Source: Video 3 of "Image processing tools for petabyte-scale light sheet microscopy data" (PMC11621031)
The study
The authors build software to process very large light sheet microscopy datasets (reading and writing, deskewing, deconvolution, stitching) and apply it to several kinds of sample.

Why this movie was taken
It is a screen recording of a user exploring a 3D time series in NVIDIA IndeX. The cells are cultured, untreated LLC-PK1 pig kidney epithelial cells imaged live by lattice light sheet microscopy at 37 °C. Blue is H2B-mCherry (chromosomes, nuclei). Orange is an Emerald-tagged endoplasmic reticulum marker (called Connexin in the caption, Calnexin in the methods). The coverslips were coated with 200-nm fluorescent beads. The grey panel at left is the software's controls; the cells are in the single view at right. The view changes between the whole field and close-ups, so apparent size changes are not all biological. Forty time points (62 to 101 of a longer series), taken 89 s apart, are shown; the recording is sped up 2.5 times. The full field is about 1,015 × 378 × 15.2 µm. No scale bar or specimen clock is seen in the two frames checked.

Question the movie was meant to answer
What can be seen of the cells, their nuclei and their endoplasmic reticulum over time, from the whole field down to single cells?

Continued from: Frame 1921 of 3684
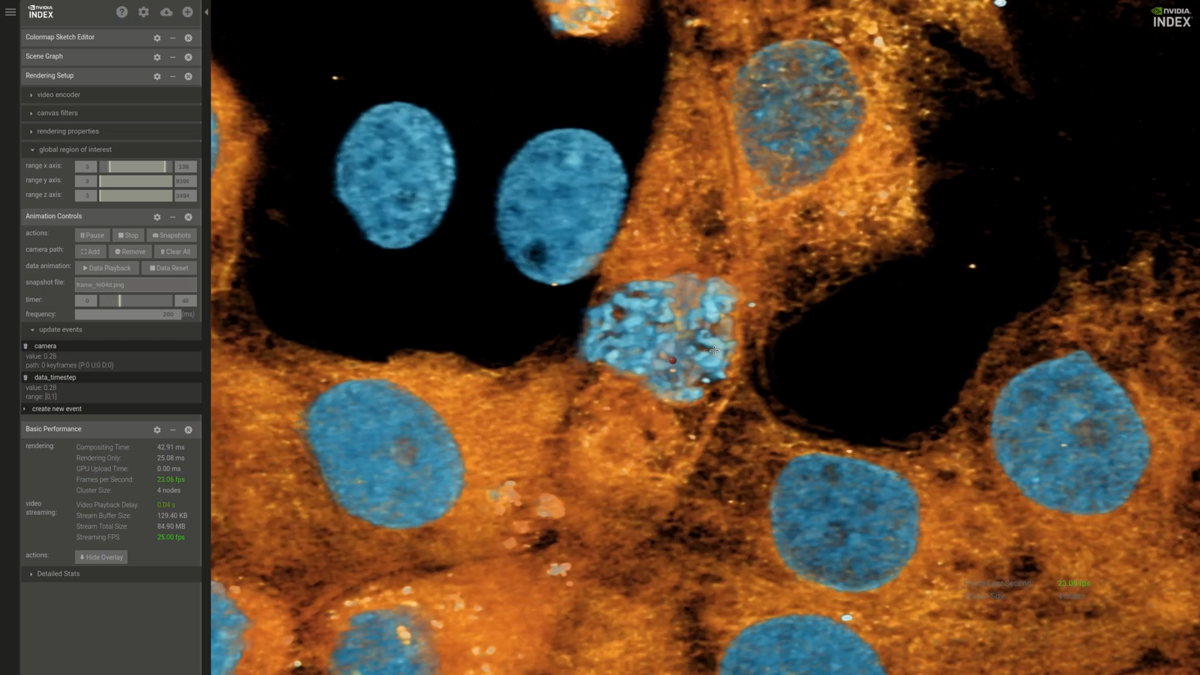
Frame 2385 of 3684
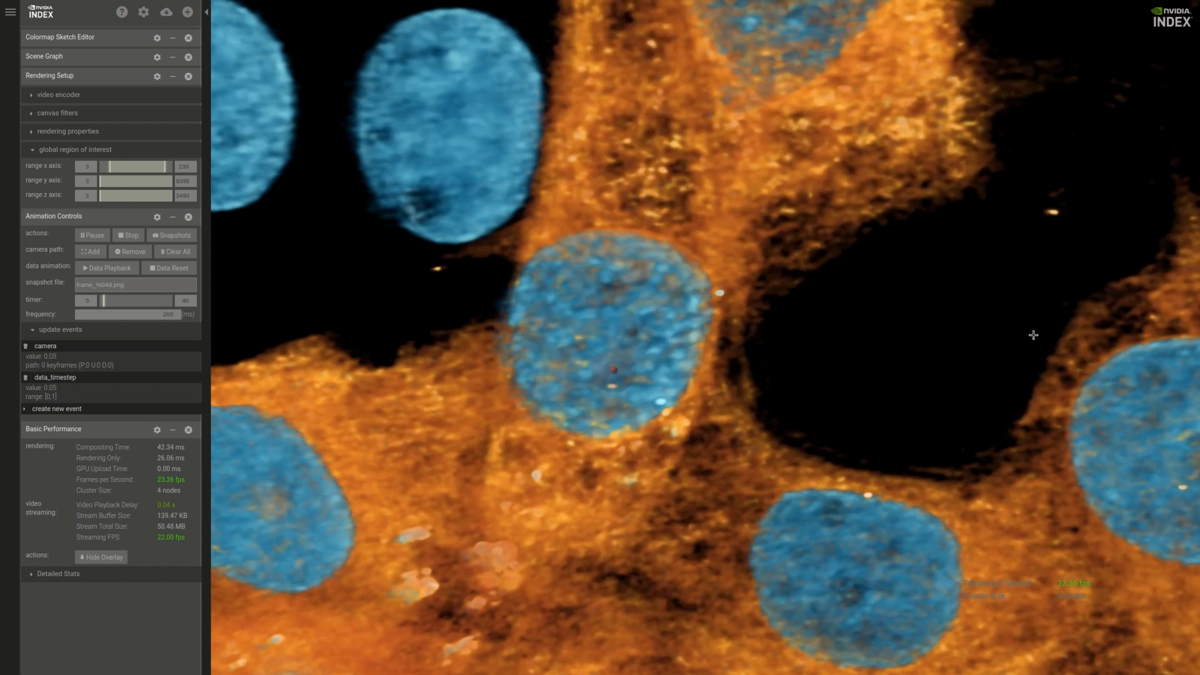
The fourth cell divides three ways, and face-on replays now show each step. By the series timer, it starts (0.05, now) with a single oval nucleus, its H2B already grainy and streaked beside smoother neighbours, so condensation has probably begun. Chromatin resolves into thick threads by about 0.27 and a ragged mass by 0.35. Between 0.48 and 0.63 the chromosomes form a branched, three-armed plate. At 0.70 three sets lie apart, their arms trailing toward a shared centre; at 0.77 furrows pinch between all of them; and by 0.86 three rounded cells are separated by ER-free gaps. This is a tripolar mitosis with three-way cleavage, although the spindle poles are unlabelled and each loop replays the same data. The starting nucleus is about as large as its neighbours, so nothing obvious points to a doubled genome.

From the threaded nucleus to anaphase takes roughly 20 minutes, close to the normal divisions nearby, so no long checkpoint arrest is evident.

The ER changes too: a coarse mesh in the spread cell becomes a smooth, dense, bulging body around the chromosomes by mid-series, then frays again in the daughters. Rounding probably compacts ER here as in the normal divisions.

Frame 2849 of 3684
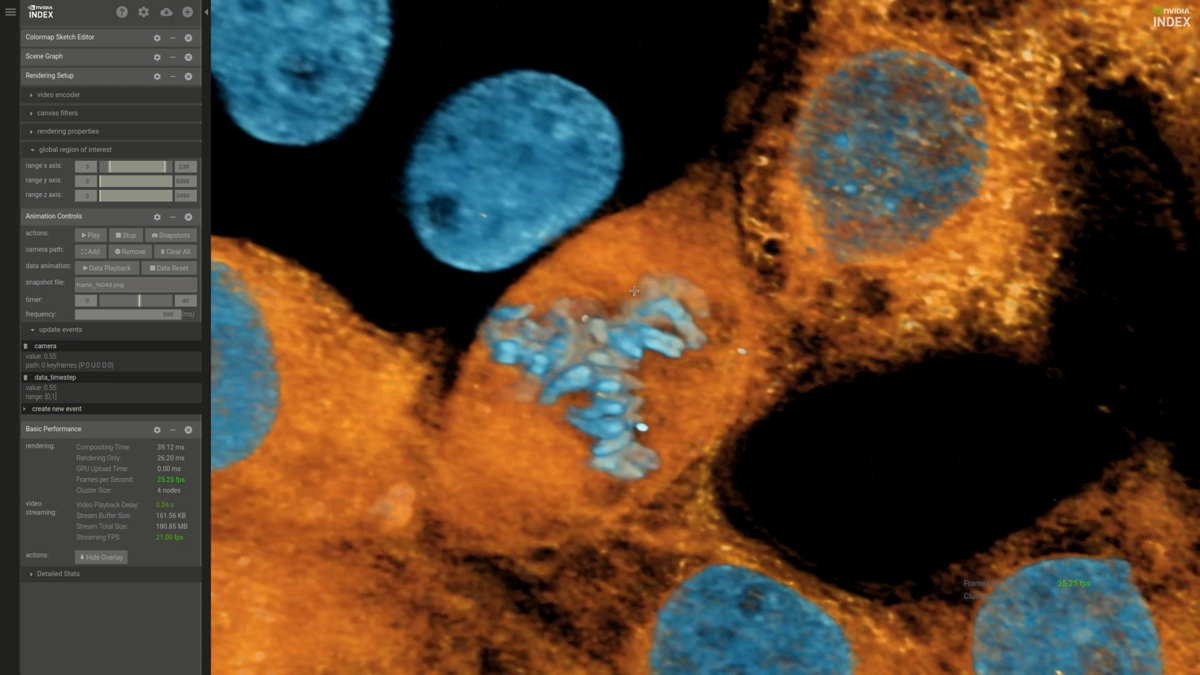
The fourth cell has lined up its chromosomes in a three-armed, Y-shaped plate, the metaphase arrangement that precedes the three-way anaphase already seen. With three poles, chromosomes gather at the midplane between each pair of poles, giving three plates that meet in the middle. Each arm here is a row of stacked chromosomes lying across its length, so the mass earlier called ragged becomes ordered. The unlabelled poles probably sit in the three ER-filled sectors between the arms. Extra centrosomes or a split pole could be the cause.

The series is first held at 0.23, where the chromosomes are thick, separate threads packed in an oval, then advanced to 0.55. From the grainy nucleus (0.05) to this plate takes about half an hour. ER changes from mesh to a smooth, dense body, while interphase neighbours keep granular ER and oval nuclei.

The checkpoint does not hold this cell in metaphase for long. It senses kinetochore attachment rather than pole number, so it may be satisfied; but in other multipolar cells checkpoint proteins often remain on centromeres at anaphase and some sister chromatids stay joined, so it may instead be bypassed [PMC2289843].

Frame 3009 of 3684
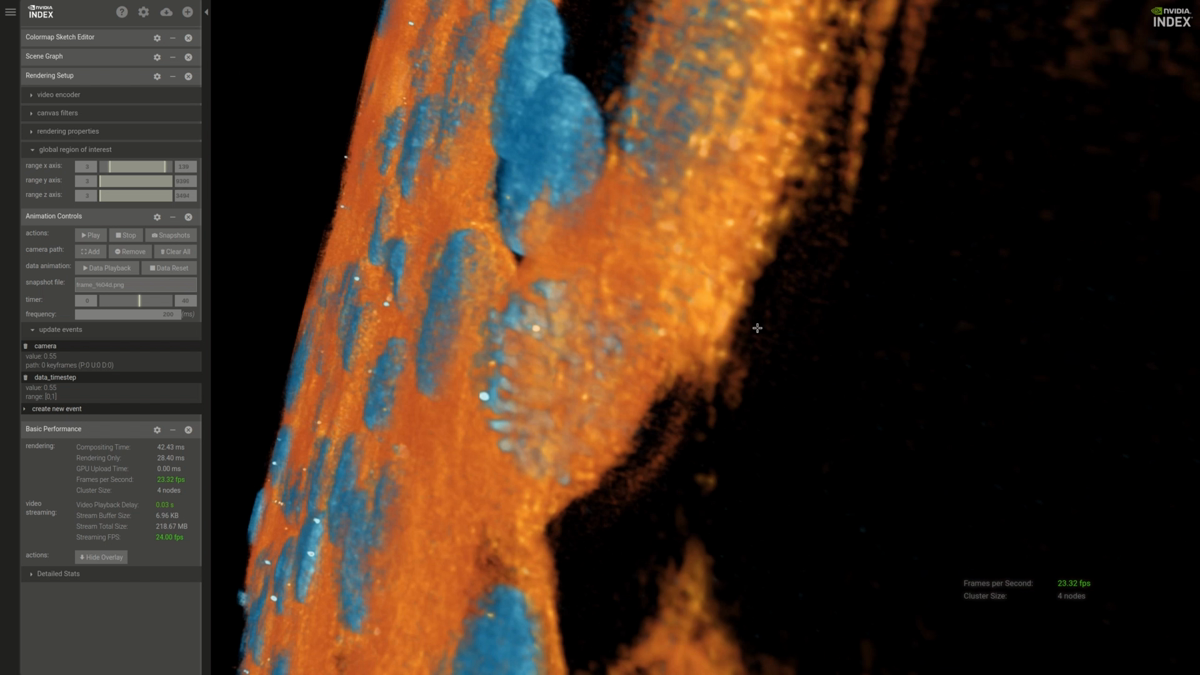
The fourth cell does not progress here: the series is held at 0.55 while the viewpoint turns, so the same mitotic moment is seen from several sides. Tilted, its Y-shaped chromosome mass becomes a broad, rounded patch with many finger-like chromosomes along its edge, embedded in dense ER. The arms are therefore probably upright walls running through much of the cell's height, as expected where three metaphase plates meet. Together with the three-way anaphase that follows at later timer values in earlier loops, this fits a tripolar spindle with its poles spread roughly within the plane of the sheet.

Interphase nuclei look flattened in near-side views, whereas the mitotic cell keeps a fuller body, consistent with rounding. Bright specks line the sheet's coverslip-facing side, supporting beads; the speck beside the plate is probably one too, rather than a stray chromosome.

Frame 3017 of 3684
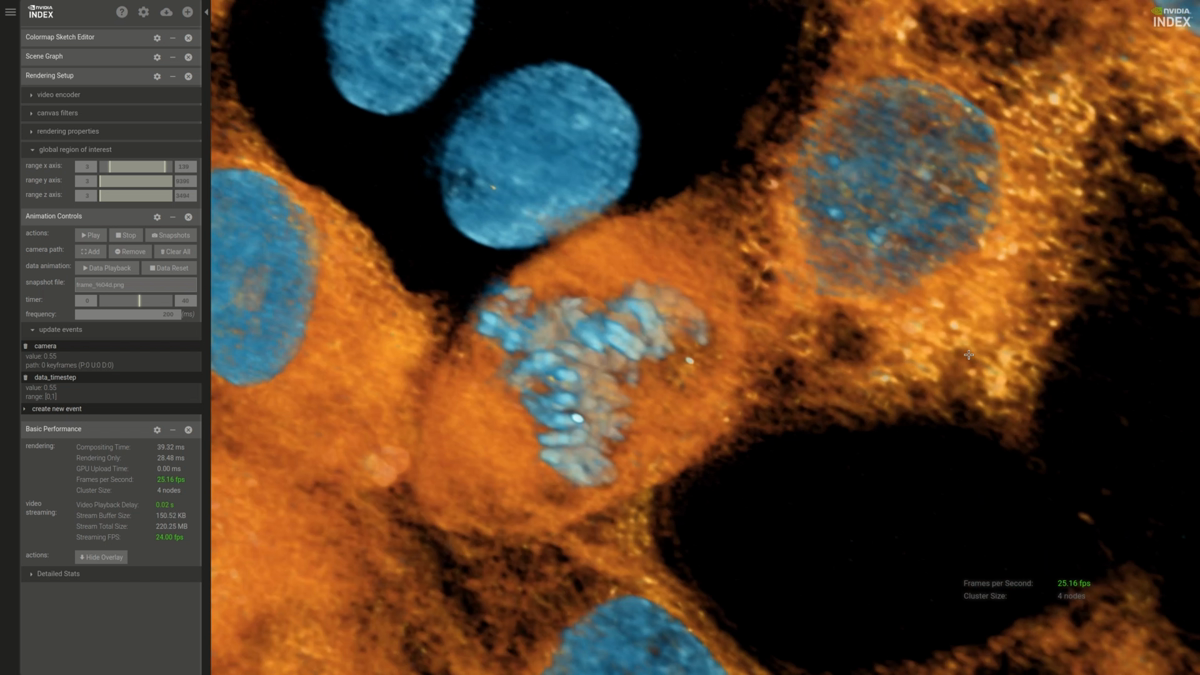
The fourth cell is still held at the same mitotic moment (timer 0.55), so nothing advances biologically. Seen nearly face-on, its chromosomes again form three joined rows, most with their long axes across the row, as chromosome arms lie across a metaphase plate. That the Y reappears after the turn makes it a real three-dimensional arrangement and keeps a tripolar spindle the best reading. Each row has a sharp side and a duller side veiled by ER signal, so the plates probably lean rather than standing exactly upright as I suggested.

Smooth ER signal fills the sectors between the rows, with no clear ER-poor spindle zones. ER above or below could hide such zones, so this marker cannot locate the poles.

The ER-positive interphase neighbour keeps a granular, streaky network, and ER signal mottles its intact oval nucleus. ER probably lies over that nucleus on the viewing side, while marker-poor neighbours' nuclei look bare.

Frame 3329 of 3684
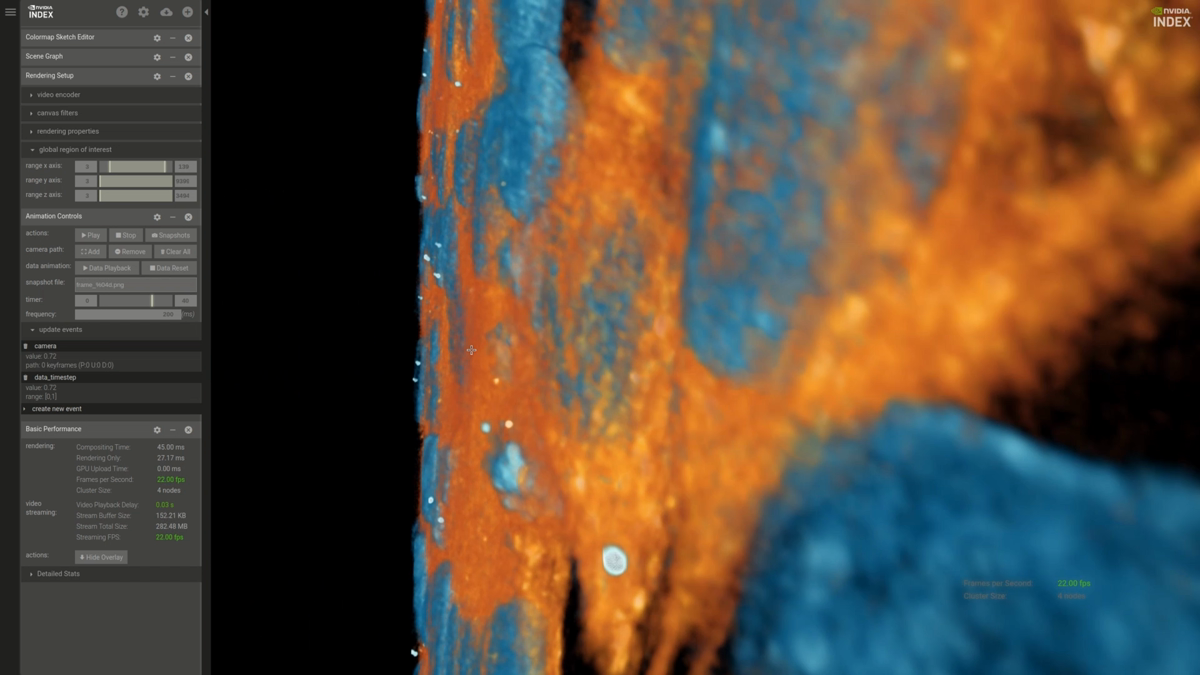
The fourth cell goes through its three-way anaphase again, now stepped slowly enough to show how the Y breaks. The plate still holds at 0.57 on the timer. As the series advances, its chromosomes are drawn into a triangle of long, taut arms around an emptier centre, and by 0.70 three compact sets lie apart with finger-like arms trailing inward. Metaphase to separated sets thus takes less than about 8 minutes. The sets lie in the sectors between the former arms, as expected if each has moved toward its own pole, so a bent bipolar plate is excluded. Each pole should draw chromatids from two plates, which would usually give unequal, aneuploid sets, although the chromosomes cannot be counted here. Separase has probably cut cohesin on most chromosomes, but in other multipolar cells some sister chromatids fail to separate [PMC2289843].

A notch already indents the cell edge between two sets at 0.70, probably the start of a cleavage furrow. ER signal stays dense around the sets but is patchier between them.

The timer then holds at 0.72 while the view turns. Edge-on, the sheet is thin, with flattened nuclei and beads along its base; a condensed H2B mass in it cannot be assigned to a cell.

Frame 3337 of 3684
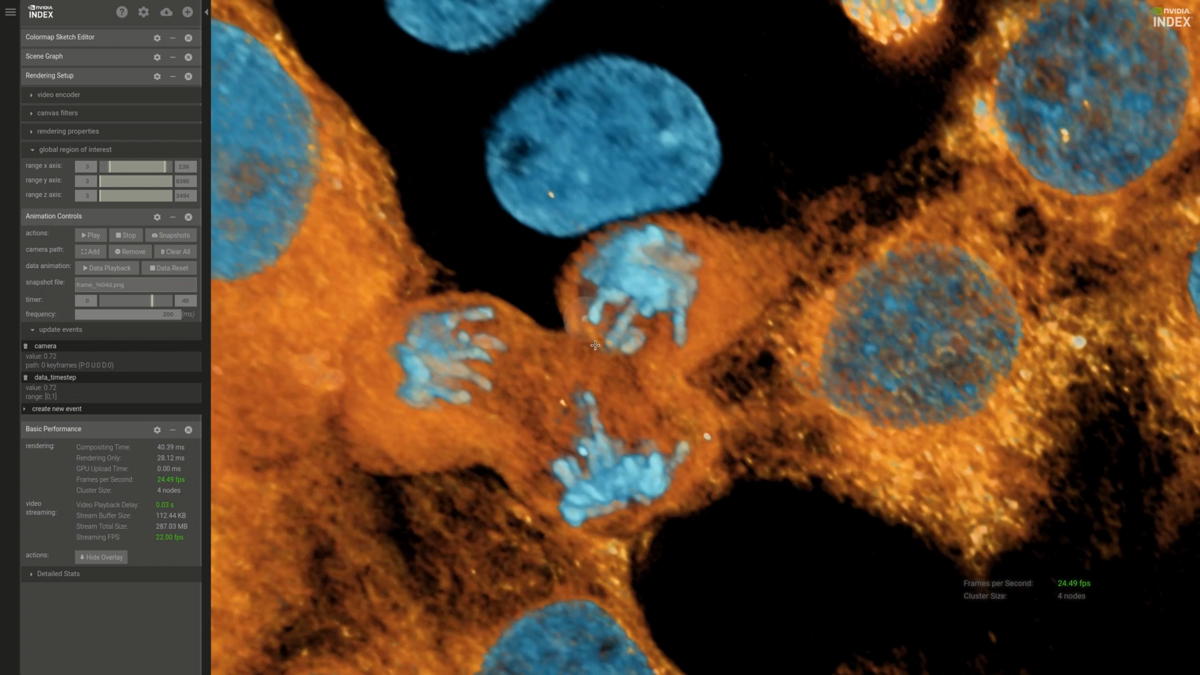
The fourth cell is still held in the same three-way anaphase (timer 0.72), so no biological time passes, but this face-on view shows how its chromosomes are being pulled. Each set is compact on its outer side, with finger-like arms pointing back toward the shared centre. That is the shape expected when kinetochores lead toward a pole and the arms drag behind. One set trails an especially long arm, probably a long chromosome or a late-separating chromatid, but it does not visibly bridge to another set.

The cell outline bulges around each set and draws inward between them, most sharply beside the marker-poor nucleus and less clearly elsewhere. In other multipolar cells, RhoA-driven actomyosin furrows form between neighbouring spindle poles, so a three-way cleavage is probably starting. ER signal is smooth and dense outside the sets but patchier between them, perhaps because membrane is kept out of the central spindle. Whether all the furrows close cannot be told here.

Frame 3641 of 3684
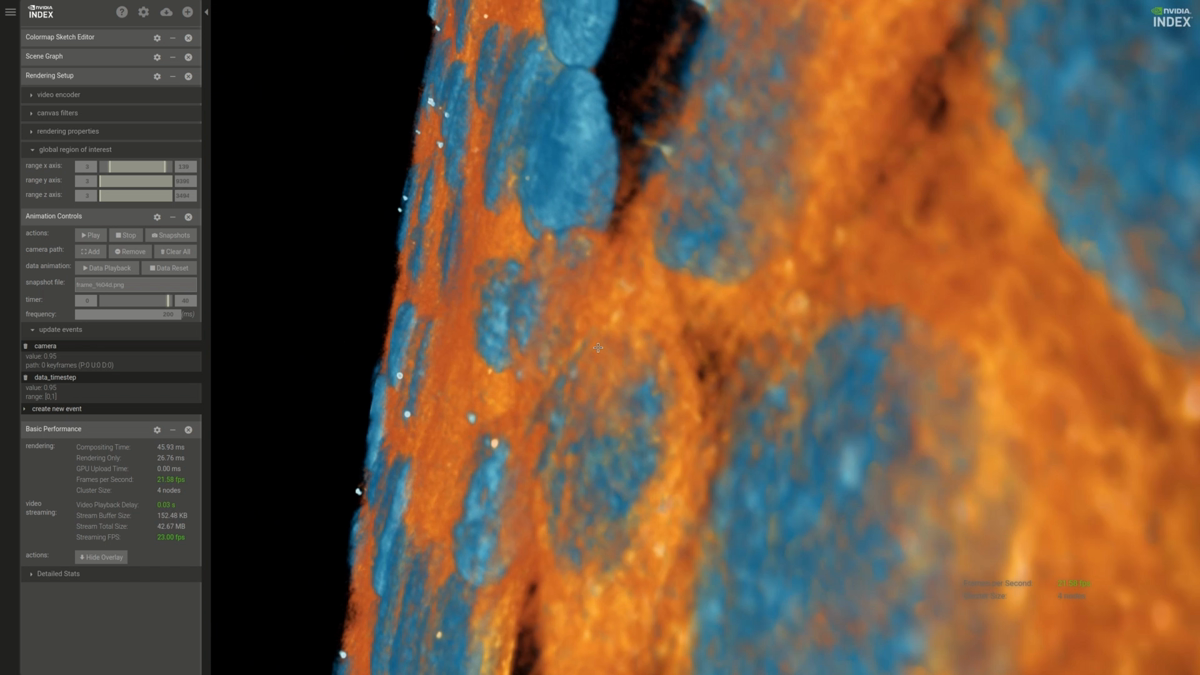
The fourth cell completes its three-way exit from mitosis, forming three daughter nuclei. Cleavage is fast: between 0.72 and 0.82 on the timer, about 6 minutes, the furrows cut in from all sides and three rounded, ER-filled bodies surround a dark, ER-free gap. The trailing chromosome arms draw into three compact, lobed masses, which then become larger, rounder and smoother. By 0.95, about 13 minutes after the anaphase view, each is a small, still-lumpy nucleus edged by ER, which fits telophase to early G1. Falling CDK1 activity is probably letting chromatin decondense while ER membrane rebuilds the envelopes. The nucleus of the daughter next to the open hole in the sheet is cleft, perhaps because its trailing arms were enclosed unevenly.

Two daughters remain close along the side facing the ER-positive neighbour, and thin bridges could go unlabelled, so complete three-way abscission is unproven. The smooth, rounded ER margins become frayed and meshy, consistent with respreading.

The final turn to an oblique, near-edge view adds no new event; flattened nuclei and beads again mark a thin sheet.

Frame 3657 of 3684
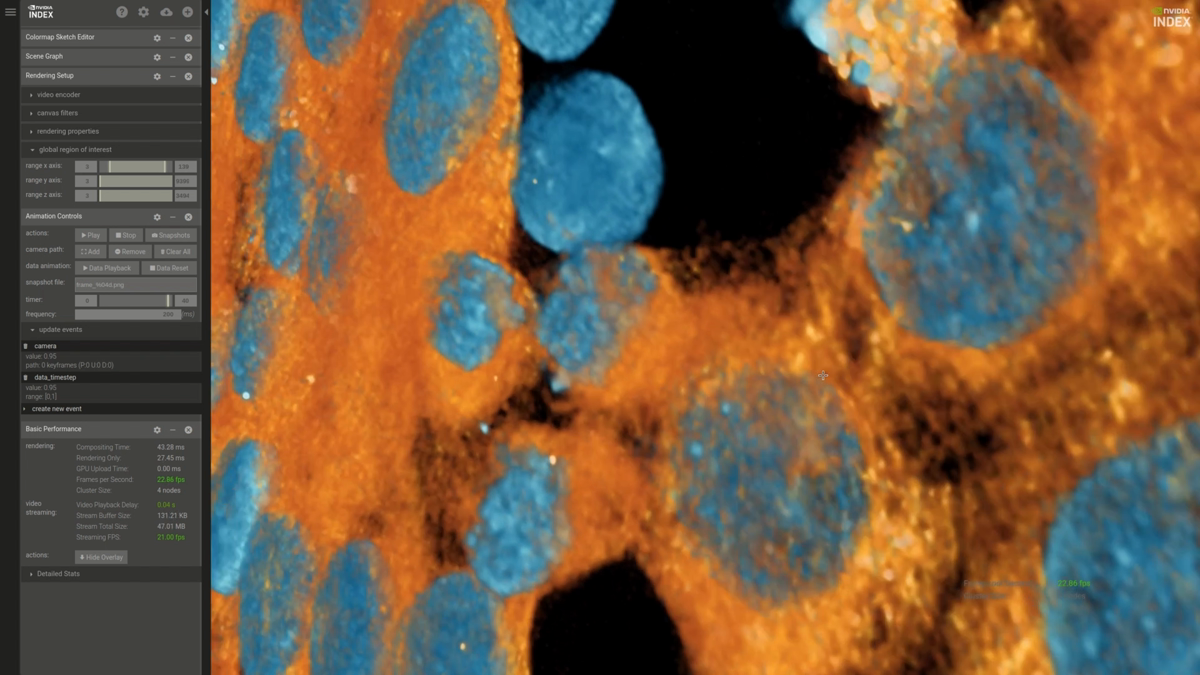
The fourth cell's three daughters do not advance here: the series stays at 0.95 while the viewpoint swings from near edge-on back toward the sheet's face. All three nuclei again lie around the ER-poor gap, smaller and lumpier than the interphase nuclei nearby, as expected for telophase or early G1 sets that each inherited only part of the chromosomes and are still decondensing. That the gap persists from this angle makes it a real separation rather than a shadow of one view. Two daughters still lie close together, with an ER-filled margin between their nuclei, so final abscission remains unproven. A small bright H2B tip touches the inner side of the nucleus beside the marker-poor cell and is probably the end of a trailing chromosome arm; a separate, isolated speck in the gap is more likely a coverslip bead.

Next to the ER-positive neighbour, the clumped body appears as a cluster of small rounded lobes carrying both signals. That fits apoptotic fragmentation, though no death marker is present. It was already compact and lobed early in the series, so it is probably a dead remnant rather than a cell dying now.

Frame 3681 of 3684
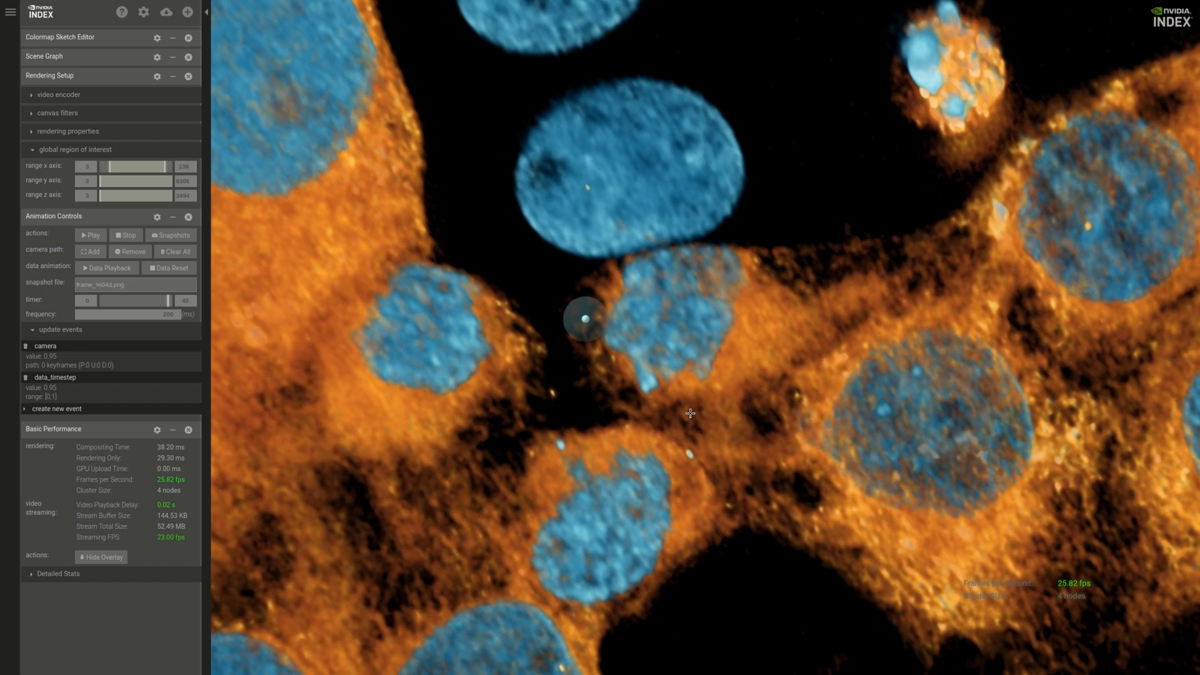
The fourth cell's three daughters remain at the same early G1-like moment (timer still 0.95), but the face-on view shows how far they have parted. A dark gap with no ER signal runs between the two daughters nearest the marker-poor nucleus, and frayed ER lines both its sides, so that furrow has probably closed nearly completely. The other two borders still hold thin, patchy ER, which could be spreading margins or remaining cytoplasmic bridges.

The daughter beside the marker-poor nucleus has a short chromatin tail pointing toward the former centre. It joins the nucleus, so it is probably a late-trailing chromosome arm enclosed by the rebuilding envelope rather than a micronucleus. The cleft in the nucleus next to the open hole also faces inward, supporting uneven enclosure of trailing arms.

The dead-looking body stays compact and detached, with smooth, rounded H2B lumps among ER-rich lobes. That strengthens the apoptosis reading, but as in earlier loops it is seen only after death has shaped it, so its death cannot be dated within this series.

